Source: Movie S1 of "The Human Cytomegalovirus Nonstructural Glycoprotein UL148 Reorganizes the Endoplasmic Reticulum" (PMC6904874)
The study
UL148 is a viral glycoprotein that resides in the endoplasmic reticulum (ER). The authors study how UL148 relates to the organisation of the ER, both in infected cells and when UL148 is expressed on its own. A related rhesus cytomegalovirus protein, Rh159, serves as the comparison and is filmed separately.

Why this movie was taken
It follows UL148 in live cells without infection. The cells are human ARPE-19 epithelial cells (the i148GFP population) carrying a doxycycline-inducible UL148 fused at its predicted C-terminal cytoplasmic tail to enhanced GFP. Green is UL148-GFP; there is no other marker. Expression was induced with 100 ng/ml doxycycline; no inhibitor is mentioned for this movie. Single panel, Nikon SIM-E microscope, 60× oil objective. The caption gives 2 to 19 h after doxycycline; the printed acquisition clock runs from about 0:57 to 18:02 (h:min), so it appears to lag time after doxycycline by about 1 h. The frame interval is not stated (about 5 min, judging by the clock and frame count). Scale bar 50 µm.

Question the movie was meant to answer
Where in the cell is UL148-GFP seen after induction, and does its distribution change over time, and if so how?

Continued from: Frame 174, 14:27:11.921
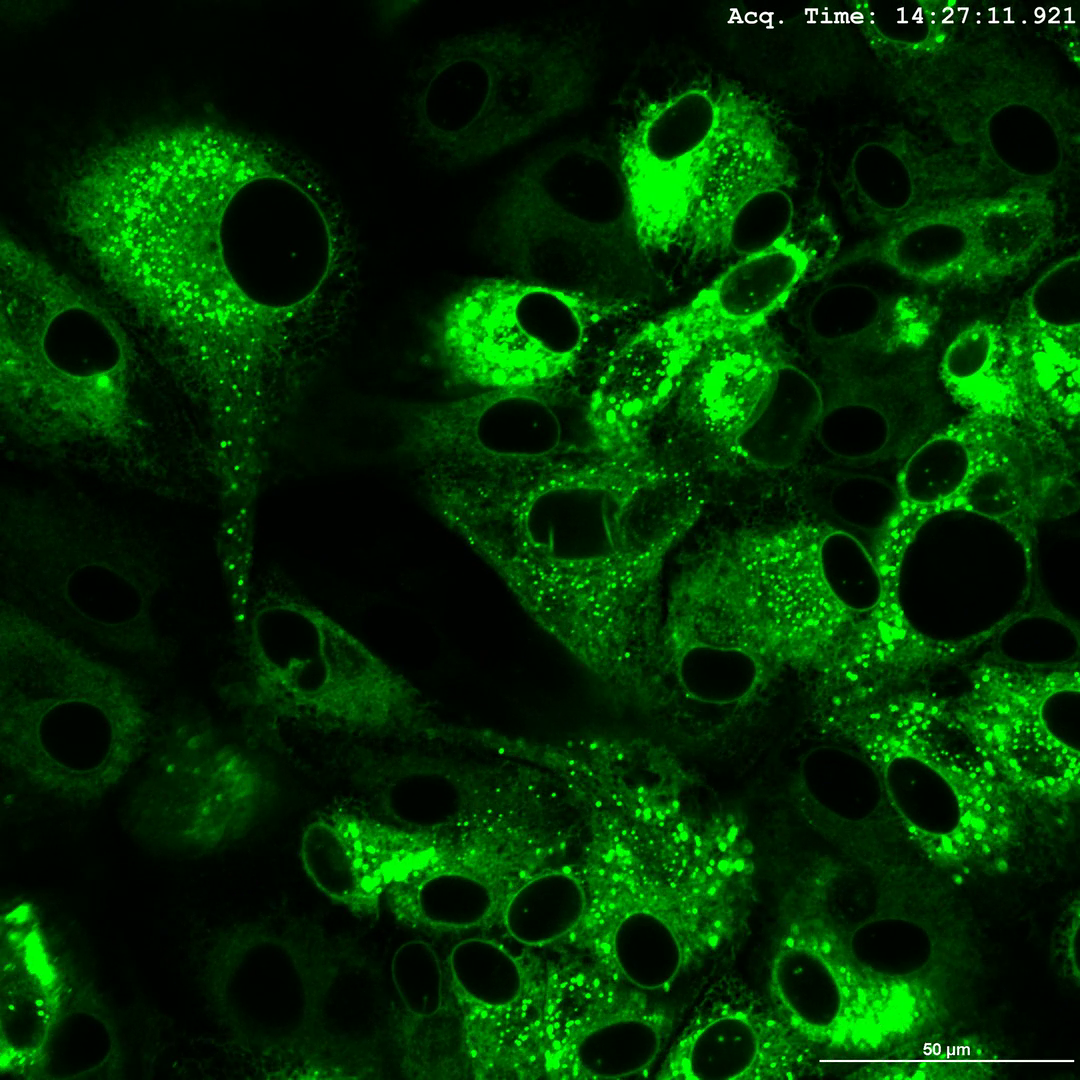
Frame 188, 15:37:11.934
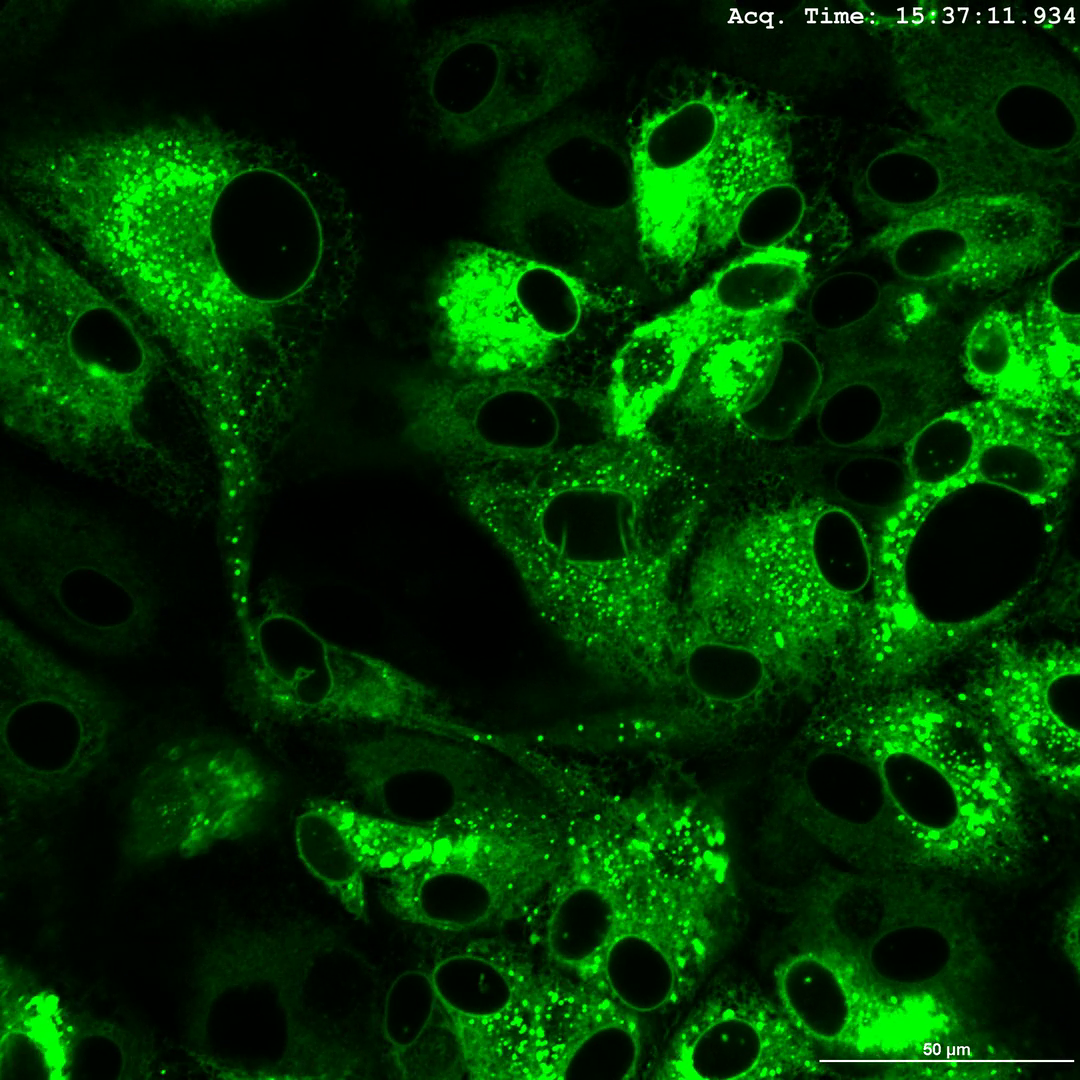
UL148 bodies are still being packed and repositioned more than newly formed, and the shape of the host cell seems to drive much of this. The lower half of the elongated cell narrows around its darker oval region over the hour, and its separate beads crowd into thick, nearly continuous borders. Its earlier opening into beads suggests that this is again crowding, though fusion cannot be excluded. Left of it, the rounded cell's mass fills its dark gaps and becomes more uniform, through denser packing or a different focal slice. In contrast, the compact mass near the lower-left group loosens into a row of distinct bodies.

In the large upper-left cell, scattered puncta pack into a dense arc around a less crowded zone beside the nucleus. Their typical distance from the nuclear edge stays near 13 µm, so they crowd together without moving onto the nucleus. Such an arc could reflect arrangement around the centrosome or Golgi, which are unmarked here. Its tapered process keeps its length and puncta, weakening my retraction reading; it may be a stretched, attached tail. Nuclear rims and fine peripheral networks persist, so UL148 still occupies the wider ER.

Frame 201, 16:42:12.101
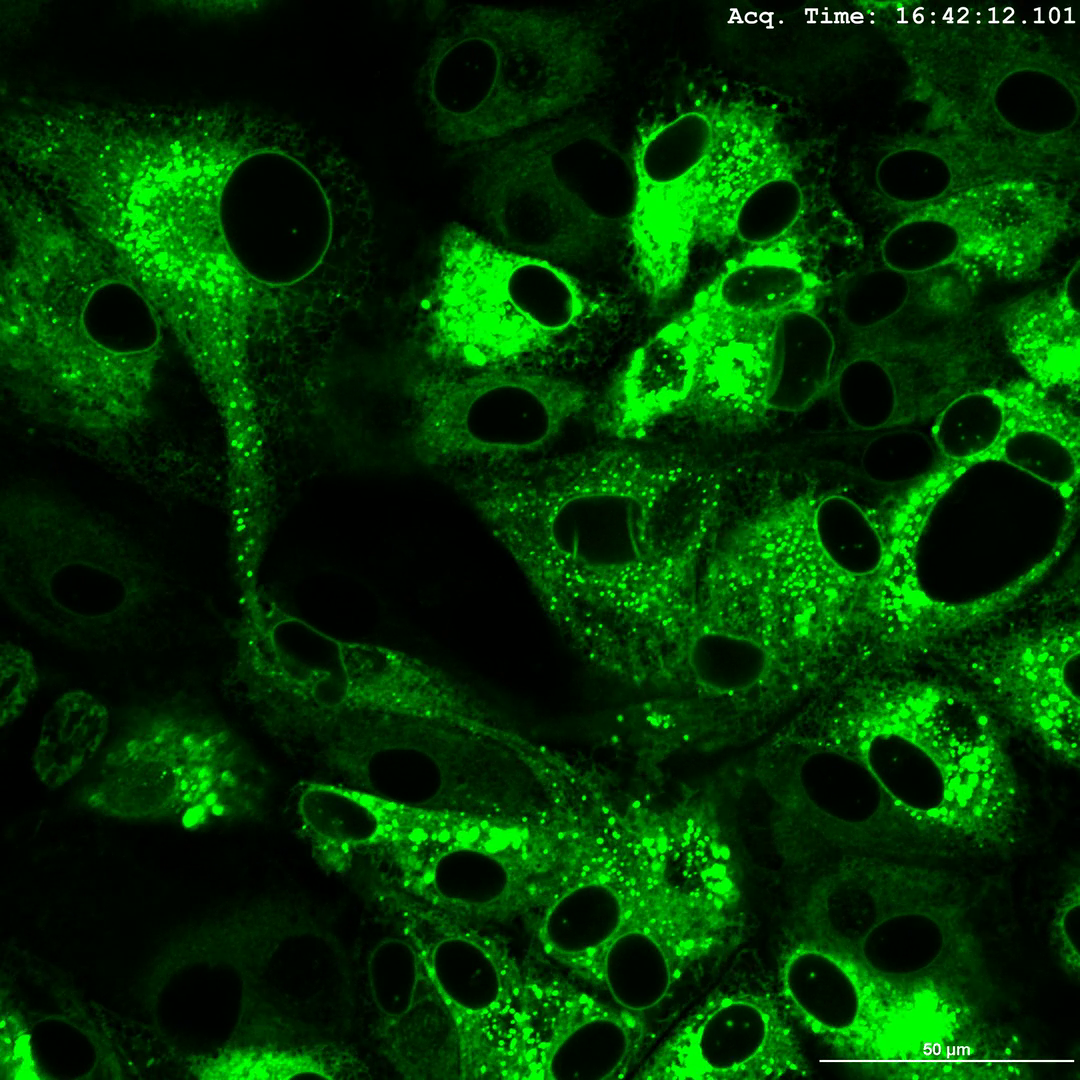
One weakly expressing cell at the left edge divides, and its UL148-labelled ER marks the stages. The nuclear rim is smooth until about 15:52, crumples with strands across the nucleus at 15:57, and has broken up by 16:02. By 16:17 to 16:27 the ER has cleared from a dark central zone and massed at two opposite sides, as expected around a spindle, which endomembranes are known to avoid (PMC10336565). A furrow pinches the cell at 16:37, and five minutes later two separate ovals filled with net-like ER lie side by side. These ovals are whole daughter cells, and a narrow slit in the better-seen one is probably its new nucleus forming. UL148 at this low level did not prevent ER clearance or division.

Elsewhere, clustering continues slowly: bodies become coarser and brighter in the granular cell right of the folded nucleus. The arc in the upper-left cell stays dense but comes no closer to its nucleus. The lower-left cell regains sharp, large bodies within about 35 minutes, confirming that its earlier dimming was focal. The tight rosette right of the lobed nucleus fades to a blur, likely by leaving focus, though dispersal is possible.

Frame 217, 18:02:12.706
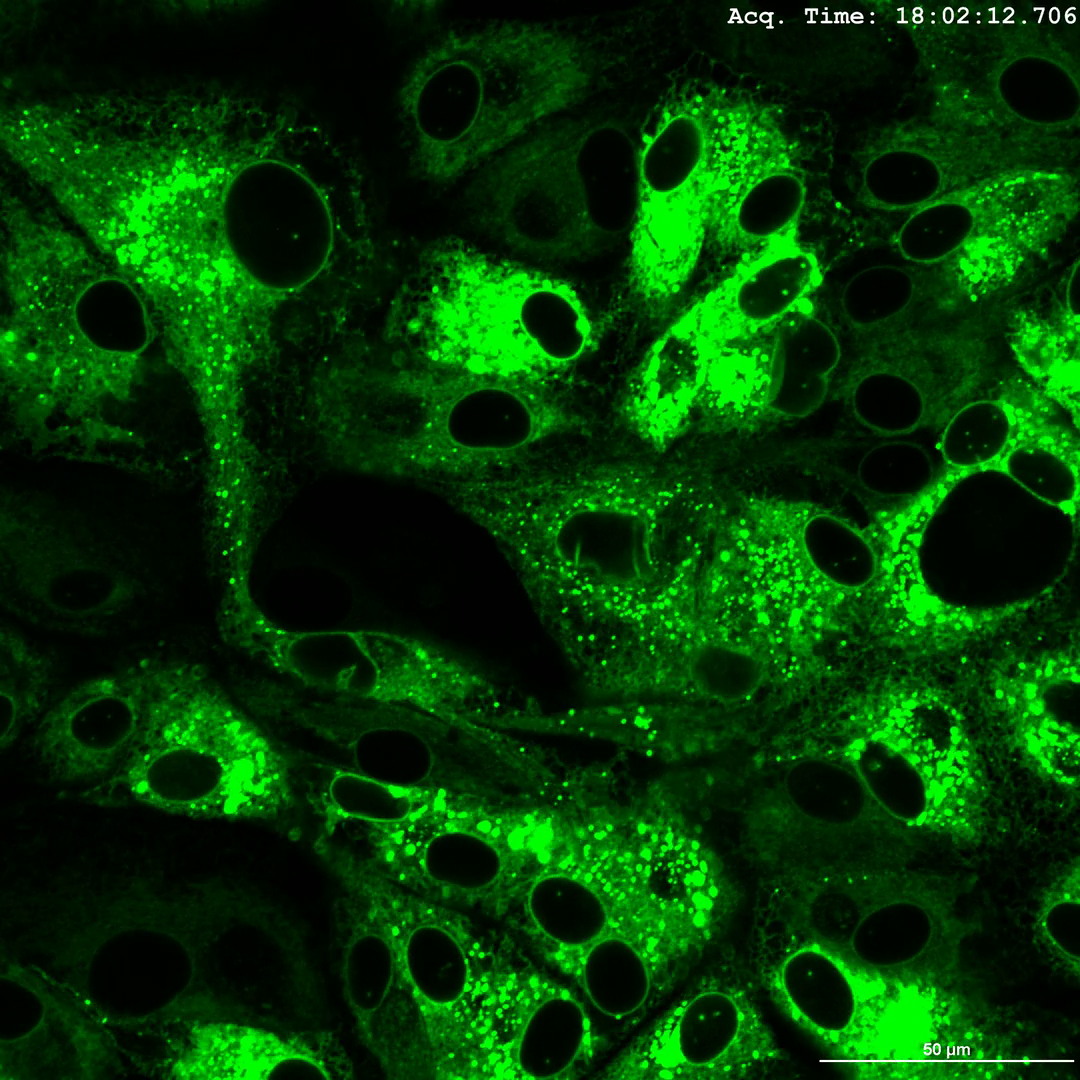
The daughter cells at the left edge rebuild their nuclear envelopes from UL148-labelled ER. In the one in full view, a thin rim surrounds a narrow nucleus by 16:47, the nucleus turns lobed and crossed by folds over the next 20 minutes, and by 17:17 it is a smooth, dark oval with only a few specks inside. Envelope closure and smoothing thus take about 35 minutes from the first separated daughters, and the ER around it regains a reticular spread as the cell flattens. The second daughter, partly out of view, also regains a rim. The UL148 present evidently does not stop ER membrane from wrapping chromatin.

Elsewhere, UL148 bodies persist and mostly rearrange. Those in the granular cell look coarser at the end, but a nearby nuclear rim blurs, so part of this may be focal. The large upper-left cell's arc loosens and its process widens with diffuse signal, so its earlier packing and thinning both partly reverse.

About 19 h after induction, UL148 alone has changed from a mainly reticular ER pattern to numerous bodies, without leaving the nuclear envelope or peripheral network. Self-association that reorganises ER membrane remains the likeliest explanation, but GFP alone cannot show whether every body is ER.

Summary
Doxycycline makes these uninfected cells synthesise UL148-GFP, which enters the ER, a continuous system of nuclear envelope, sheets and tubules. Clock times run about 1 h behind induction. From 0:57 to 2:27, UL148 was scarce and mainly reticular, with nuclear rims and a perinuclear meshwork; the few puncta predated it and were probably autofluorescent. By 4:37 one upper-centre cell had uneven patches. In the left-hand cell, foci appeared by about 5:00, and by 6:47 many cells held discrete bodies. From 8:22 to 12:12, bodies enlarged and lagging cells joined; the large upper-left cell was smooth at 6:47, showed fine puncta by 10:27 and was filled with them by 12:12. Thereafter bodies were mostly packed, loosened and moved, often with the cell's shape, until 18:02. One mass moved about 20 µm between 10:07 and 11:22, probably inside a retracting cell process. Nuclear rims and peripheral networks persisted throughout, except in one cell that divided between about 15:57 and 16:42 and rebuilt its nuclear rims by 17:17.

The likeliest mechanism is that UL148 accumulates until it self-associates and draws ER membranes together, with bodies growing by recruitment and perhaps merging. Transport and cell-shape changes probably move them afterwards. The movie does not show these molecular steps.

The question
UL148-GFP is first seen in a pattern typical of ER, including the nuclear envelope, and then redistributes over hours into bright bodies and perinuclear masses while a reticular pool remains. The movie answers where and how the distribution changes clearly: compare 0:57 and 2:22 (reticular), 6:47 (foci in many cells), 11:22 (larger bodies, more cells) and 18:02 (widespread clusters with intact rims). Onset and extent vary between cells. It only partly addresses ER organisation. With one marker, the bodies could be remodelled ER, protein aggregates or other compartments. In the separately filmed Rh159 cells, signal stays mainly reticular with clear rims even at 18:02, when average field brightness matches that reached here at about 7:30, with bodies already common. This argues against an inevitable effect of the GFP tag or of expressing any such protein, although expression was not matched cell by cell.

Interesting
1. A cell near the right edge surrounds another cell with its own nucleus and ER (clear by 6:47). The inner cell's signal falls to about a third between 11:17 and 12:12 and is nearly gone by 12:52, while the vacuole wall and neighbouring nuclear rims stay sharp; the empty vacuole is larger at 18:02. This is probably entosis-like engulfment and digestion, though acid quenching of GFP could speed the apparent loss. Confidence is moderate to high for engulfment, lower for digestion. Test with z-stacks, membrane and DNA dyes, LC3 and LAMP1 markers, and an acid-stable fluorophore.

2. A weakly expressing cell divides in view: its ER clears from the spindle zone, and a daughter nucleus is enclosed and smoothed within about 35 minutes of separation. Division is clear, but whether heavily clustered cells can do this is unknown. Test by scoring mitosis against UL148 level and following how bodies are shared between daughters, with a DNA marker.

3. Clustering starts hours apart in different cells; the large, big-nucleated upper-left cell lags. Dilution in a larger volume, or a different stress state, could delay a concentration threshold. The delay is clear, its cause uncertain. Test by relating onset to UL148 per ER volume using a second ER marker and unsaturated images, varying doxycycline, and adding an unfolded-protein-response reporter.

